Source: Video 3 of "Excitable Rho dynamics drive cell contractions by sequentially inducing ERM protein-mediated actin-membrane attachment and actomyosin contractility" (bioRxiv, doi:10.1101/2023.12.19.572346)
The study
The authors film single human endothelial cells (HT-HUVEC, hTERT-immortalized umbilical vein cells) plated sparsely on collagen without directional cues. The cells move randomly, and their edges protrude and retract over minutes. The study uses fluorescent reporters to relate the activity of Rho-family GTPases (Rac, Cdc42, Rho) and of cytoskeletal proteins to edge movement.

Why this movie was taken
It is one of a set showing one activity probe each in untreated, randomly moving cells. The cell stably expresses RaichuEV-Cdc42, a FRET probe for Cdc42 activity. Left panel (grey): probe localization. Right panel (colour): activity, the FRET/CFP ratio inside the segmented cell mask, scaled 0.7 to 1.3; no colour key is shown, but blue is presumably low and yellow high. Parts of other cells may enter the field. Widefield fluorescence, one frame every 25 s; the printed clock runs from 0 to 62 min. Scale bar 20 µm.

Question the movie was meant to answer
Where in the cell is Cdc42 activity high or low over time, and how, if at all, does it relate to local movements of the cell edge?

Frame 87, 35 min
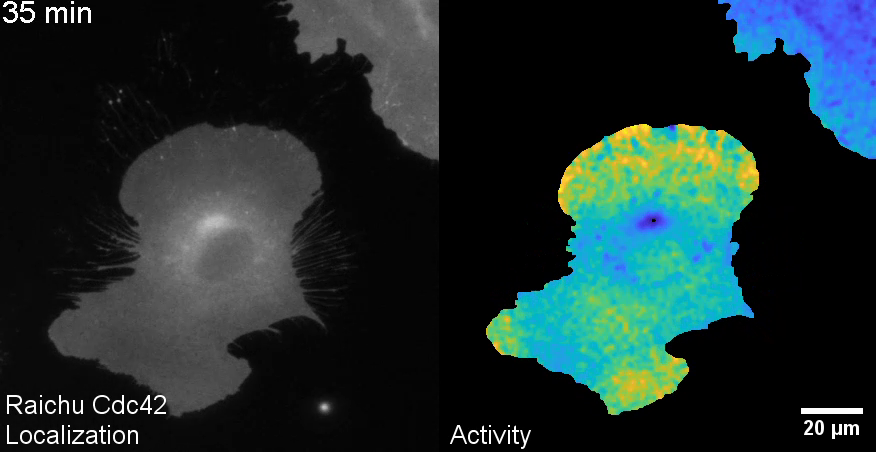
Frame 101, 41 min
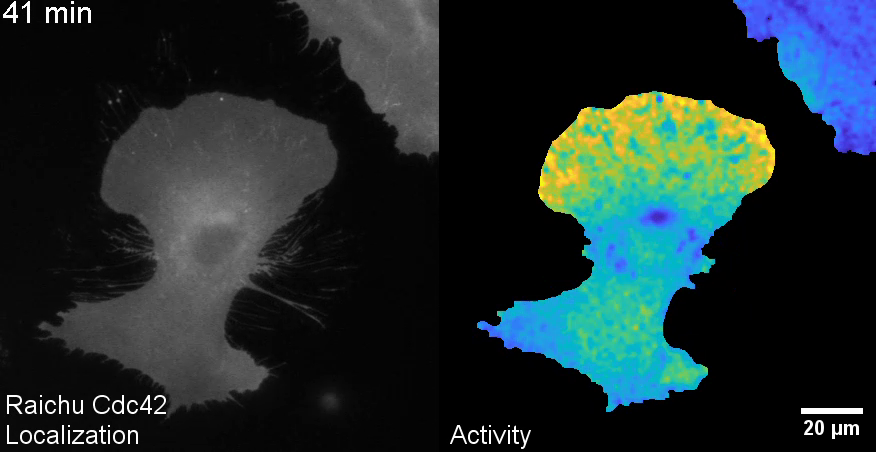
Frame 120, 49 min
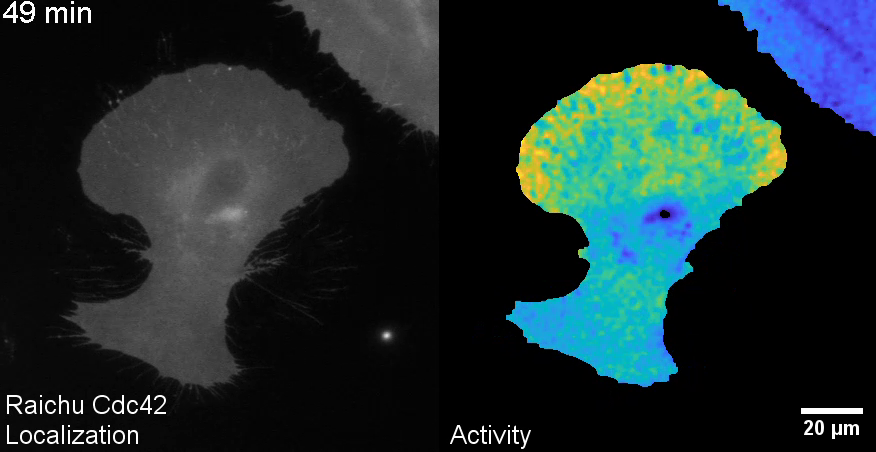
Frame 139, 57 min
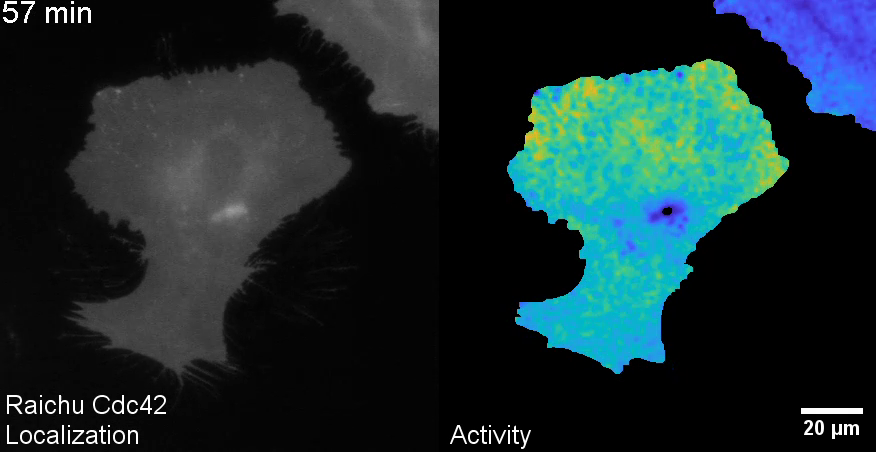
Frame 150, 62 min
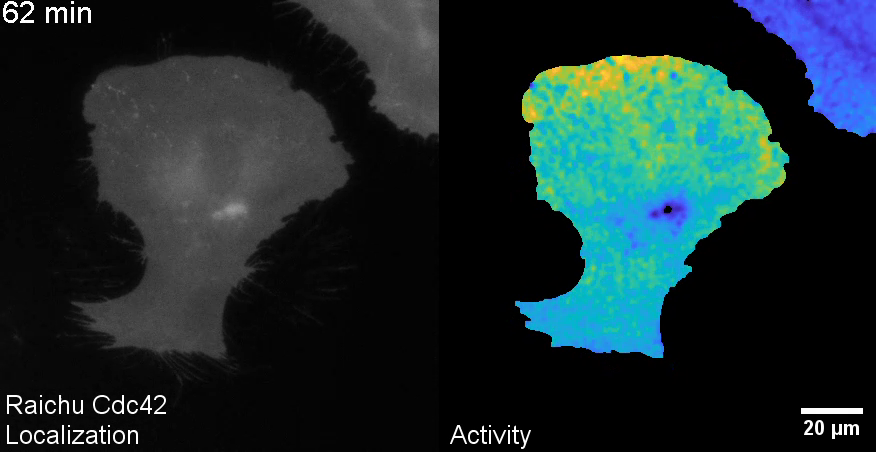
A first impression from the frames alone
The Cdc42 activity boundary stays near the bright organelle and neck while the nucleus crosses it. Seen: from about 37 min the high-to-low transition lies just ahead of the bright structure, and it stays roughly there to the end. The nucleus lies on the low side at about 40 min and on the intermediate-to-high side by about 49 min, yet the boundary does not follow it. The notes described activity as stopping short of the nucleus, and the later frames show that nuclear position does not set this limit. Inference: thickness around the nucleus is a poor explanation. A barrier or sink tied to endomembranes, the narrow neck geometry, or localized GAPs could hold the boundary.

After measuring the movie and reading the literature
Cdc42 activity border stays while nucleus passes it
In one crawling endothelial cell, the border behind a region of high Cdc42-sensor signal shifted by no more than about 3 micrometres while the nucleus moved about 25 micrometres forward across it; the border lay close both to where the cell's edge had earlier been and to a bright organelle, and what holds it there is untested.

What cannot be settled comes first: there is one Cdc42 cell and one nuclear crossing, with no organelle marker, inert Cdc42 FRET control or displacement experiment. The cause of the border is untested.

The cell first retracts its upper edge and at about 26 min builds a large lamella there. The Cdc42 sensor is high throughout this lamella and drops at its base. The reader's observation is confirmed. Over frames 76-143 the fitted border stays at row 196 ± 6 px (±2 µm), about 6 µm ahead of the bright structure. The nucleus passes that structure in frames 103-114. Fitted separately in three thirds of the cell width, the border shifts -9, +2 and -5 px across the crossing, while the nucleus moves -79 px. With nucleus and organelle halo masked, the lamella exceeds the belt behind it in 61 of 61 frames, although contrast falls from 0.20 to 0.08.

Two corrections: the low zone is a trough, with partial recovery in the tail in 61 of 61 frames; and the narrowest neck lies about 25 µm behind the border and moves separately, so only the cell's shoulder is nearby.

The first inference is partly supported. The nucleus does not set the limit here. Thickness cannot be dismissed so easily: until frame 107 grey intensity predicts ratio with Spearman -0.77 to -0.87; only later, when grey is equal on both sides and a step persists, does it weaken. The paper documents this geometry bias for its Rho probes.

A landmark the reader missed is the former cell edge, at row 196-203 before protrusion. The border is within 2 µm of the old outline in 9 of 15 strips early and 14 of 15 later, and old outlines explain far more variance than distance to the present edge. But a horizontal line does as well or better, the left third follows the organelle (r 0.77) while the centre does not (r 0.16), and the cell's earlier lower lamella agrees in only 2 of 4 windows. Organelle and old edge therefore remain rivals, about 0.32 against 0.4.

None of the four other movies shows a nuclear crossing by eye; the Rac cell, the only one measured, gives a weak, graded counterpart. The paper plots Cdc42 only within 1.95 µm of the edge. Cdc42 high at the front and falling toward the nucleus is known, and front-back ER polarity independent of MTOC-nucleus order is known. What remains new is a single natural dissociation of nucleus from an interior Cdc42 border. A dead-FRET Cdc42 sensor with ER and Golgi markers would decide what holds it.

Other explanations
1. Nucleus/nuclear thickness sets the border: rejected in this cell; border shift -9 to +2 px against -79 px for the nucleus. ~0.03.
2. Organelle/endomembrane sink, or low-FRET endomembrane probe: ~0.32, not separable. For: steady ~6 µm offset, left third tracks it, lateral step weaker late (0.04-0.16 vs ~0.2 centrally), trough sits at and behind it. Against: central third does not track it; circles centred on it explain 0.06-0.27 (a harsh test).
3. Thickness/probe-localization bias of widefield FRET: not excluded up to f107 (Spearman grey-ratio -0.87, -0.77). Weaker later: -0.47, -0.20; at f126-138 grey is equal (73.7 vs 75.4) while ratio is 1.038 vs 0.930. Fading contrast as grey evens out is what this rival predicts in part. Sole cause ~0.15; early contributor ~0.5.
4. Geometric pinning: narrowest neck rejected (25 µm behind; border at row 184-193 at f66-74, before a neck exists). Shoulder pinning possible but correlation is 0.15. ~0.07.
5. Fixed-field illumination artefact: unlikely, ~0.03; the cell covered these rows earlier with another pattern (a check kymograph).

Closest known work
Nearest opened: PMC6240110 (passages read): TIRF FRET in randomly migrating HeLa; Cdc42 peaks at the edge and decays toward the nucleus (8.3 µm), set by GEF/GAP patterns rather than transport. Same: front-high, low toward nucleus. Left as new: a nucleus crossing a standing interior Cdc42 border, in one cell.
PMC11236710 (passages read): ER-PM contacts, denser at the back (also HUVEC), confine receptor signalling to the front; the ER gradient is similar whether the MTOC is before or behind the nucleus. Same: organelle-nucleus order does not set polarity. Differs: no Cdc42 biosensor or moving nucleus in the passages read.
PMC5746273 (passages read): theory of fronts pinned in concave domains; no cell data in the passages read.
PMC7971540 (abstract only): model, cell shape affects Cdc42 pattern.
PMC10724141 (abstract only): Rac coupled to protrusion.

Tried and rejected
Nuclear anchoring; fixed-width gradient from the current edge for the upper lamella; narrowest-neck pinning; grey/thickness as sole cause in late frames. Contour-level memory of the old edge: not shown (horizontal line as good or better). Repeat in the cell's lower lamella: 2 of 4 windows only. Organelle tracking by thirds: 1 clear yes, 1 no, 1 unclear. First organelle tracker jumped to the cell edge and was replaced. Checks failed for coding reasons.

